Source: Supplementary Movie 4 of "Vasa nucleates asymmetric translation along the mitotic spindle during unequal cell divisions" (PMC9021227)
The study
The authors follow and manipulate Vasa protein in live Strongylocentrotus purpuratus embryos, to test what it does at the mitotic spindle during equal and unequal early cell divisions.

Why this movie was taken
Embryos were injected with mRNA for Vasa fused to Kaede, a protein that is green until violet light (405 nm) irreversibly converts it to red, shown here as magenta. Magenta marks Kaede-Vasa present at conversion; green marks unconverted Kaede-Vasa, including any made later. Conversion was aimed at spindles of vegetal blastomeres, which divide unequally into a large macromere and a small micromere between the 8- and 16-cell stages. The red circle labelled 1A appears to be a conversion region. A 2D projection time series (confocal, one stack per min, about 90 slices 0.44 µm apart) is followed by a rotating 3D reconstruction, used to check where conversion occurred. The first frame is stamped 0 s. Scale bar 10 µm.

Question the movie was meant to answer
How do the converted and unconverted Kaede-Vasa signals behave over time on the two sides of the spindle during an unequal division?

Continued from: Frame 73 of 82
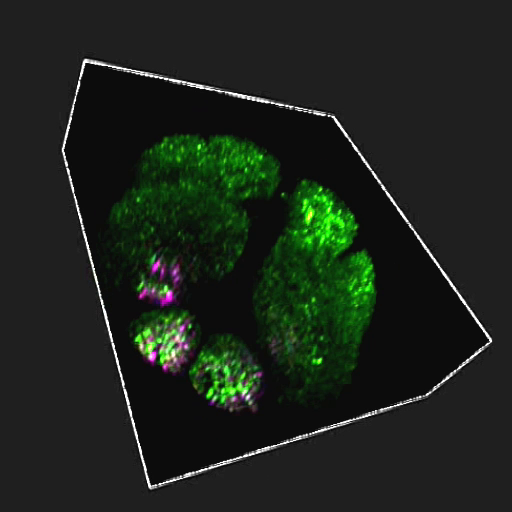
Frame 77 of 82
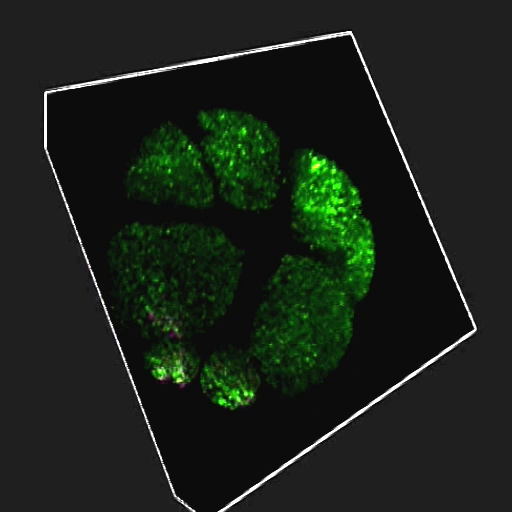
Vasa keeps its unequal partition while the converted pool fades in both of blastomere 1A's daughters. The fall begins while the viewing angle is unchanged, so turning cannot explain all of it. The macromere's cluster shrinks to a few specks near the division plane. The micromere loses coarse granules of both forms, and neither daughter shows a matching gain. This fits dispersal after mitosis, although bleaching, turnover or focal drift remain possible. Unconverted Vasa in the unirradiated pair beside the other macromere stays bright, so a general loss of signal is unlikely to be the whole cause.

Both micromeres still hold dense, mainly unconverted Vasa, now strongest on their outer, vegetal sides, which suggests local retention, perhaps near the cortex. Neither macromere rebuilds a comparable unconverted cluster, and the earlier-dividing one loses its last clear converted trace.

The final turn separates overlapping blastomeres and makes 1A's micromere appear to abut its macromere, so the wide gaps elsewhere and the lost cleft need not be cell movements.

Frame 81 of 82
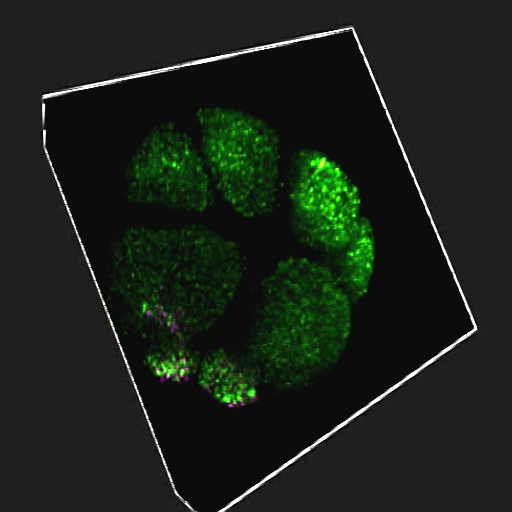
Vasa's unequal partition persists to the end of the sequence, while its granules keep rearranging within each cell. The view barely turns, so much of this is probably real, though focal drift could contribute. In 1A's micromere, the bright outer clumps break into a more even scatter of mixed converted and unconverted granules. The earlier-dividing micromere's granules also spread, keeping a bright cluster at its outer edge. This weakens my suggestion of stable retention near the cortex; Vasa more likely stays mobile inside the micromere after spindle disassembly.

1A's macromere keeps a few converted specks near the division plane, so the fading I described does not continue to complete loss. A small unconverted granule beside them is far short of a rebuilt pool, and the other macromere holds only even haze. Together, the evidence favours biased inheritance or retention of existing Vasa by micromeres. It cannot exclude new synthesis there, because unconverted Vasa was already abundant.

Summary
Vegetal blastomeres divide unequally, and Vasa granules are partitioned mainly into the micromere. In other work, Vasa associates with mitotic spindles [PMC12925329]; here the spindle, asters and chromosomes are unlabelled, but a companion movie with labelled microtubules shows Vasa streaks along a spindle that is already vegetally biased before furrowing. At 0 s, one vegetal cell is already cleaving, with dense unconverted Vasa in its micromere and converted patches on both sides of the division plane. Blastomere 1A is undivided, but its Vasa is already gathered vegetally. After conversion, visible by 40 s, its Vasa becomes streaky from about 2 to 4 min, shifts 4 to 5 µm vegetally, splits by 5.5 min into a dense vegetal mass and a sparse animal-side remnant, and is separated by a furrow by 6 min 50 s. Streaks become scattered granules by 8 to 9 min, probably as the spindle disassembles, and converted granules dim in both daughters at about 10 min. Macromere-side Vasa thins to haze or a few specks, while micromeres stay densely granular. The later reconstruction first holds near 0 s, then turns while time advances, and shows the same sequence. In the more equal pair, Vasa lies on both sides of the cleft, then scatters, earlier in one daughter than the other.

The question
The movie answers this partly. In 1A, about 60% of the granular converted signal goes to the micromere, with a sparser remnant in the macromere (frames 14, 35, 57, 61 and 68). Thin converted haze also spreads through the large macromere; counting it, the micromere holds only about 40% of the projected signal, so the bias lies in granules. In the earlier-dividing cell, converted Vasa in the macromere loses its granules, while the micromere keeps dense, mainly unconverted Vasa; its share of converted signal dips, then returns to near the starting 40%, so net transfer is not evident (frames 4, 35 and 81). Allowing for an offset of about 2 µm between the two signals, converted and unconverted Vasa come to occupy the same granules within minutes, which suggests exchange. A little unconverted Vasa joins the macromere remnants, but neither macromere rebuilds a comparable pool (frames 19, 77 and 81). Existing Vasa therefore helps supply the micromere, most clearly before the furrow forms. The movie does not separate transport, selective retention and flow, or loss from bleaching. It also cannot test new synthesis, because unconverted Vasa was abundant from the start.

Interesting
First, Vasa persists as granules in micromeres while macromere Vasa becomes haze or sparse specks, and the micromere granules mix the two forms and keep rearranging after division. The two cytoplasms may differ in how they assemble or hold Vasa granules. I am fairly sure of the difference, less of the cause; photobleaching recovery in each daughter, with RNA-binding mutants of Vasa, would test it.

Second, 1A's pool surrounds a dim core before the furrow forms. Chromosomes or a centrosome may exclude Vasa, while microtubules hold it; in the companion movie the spindle poles are poor in Vasa. Confidence is moderate for the core and low for its identity; co-imaging histone, tubulin and a centrosome marker would settle it.

Third, 1A's macromere blebs as the furrow forms, then retracts within about two minutes. The earlier-dividing macromere and the unirradiated, more equally dividing pair also carry blebs at 0 s and lose them by about 2 min. Blebbing therefore accompanies cleavage generally here, and neither unequal furrowing nor local violet light is needed; furrow pressure under weak cortex is likely, but injection or mounting could contribute. Imaging cortical myosin in uninjected controls would help.

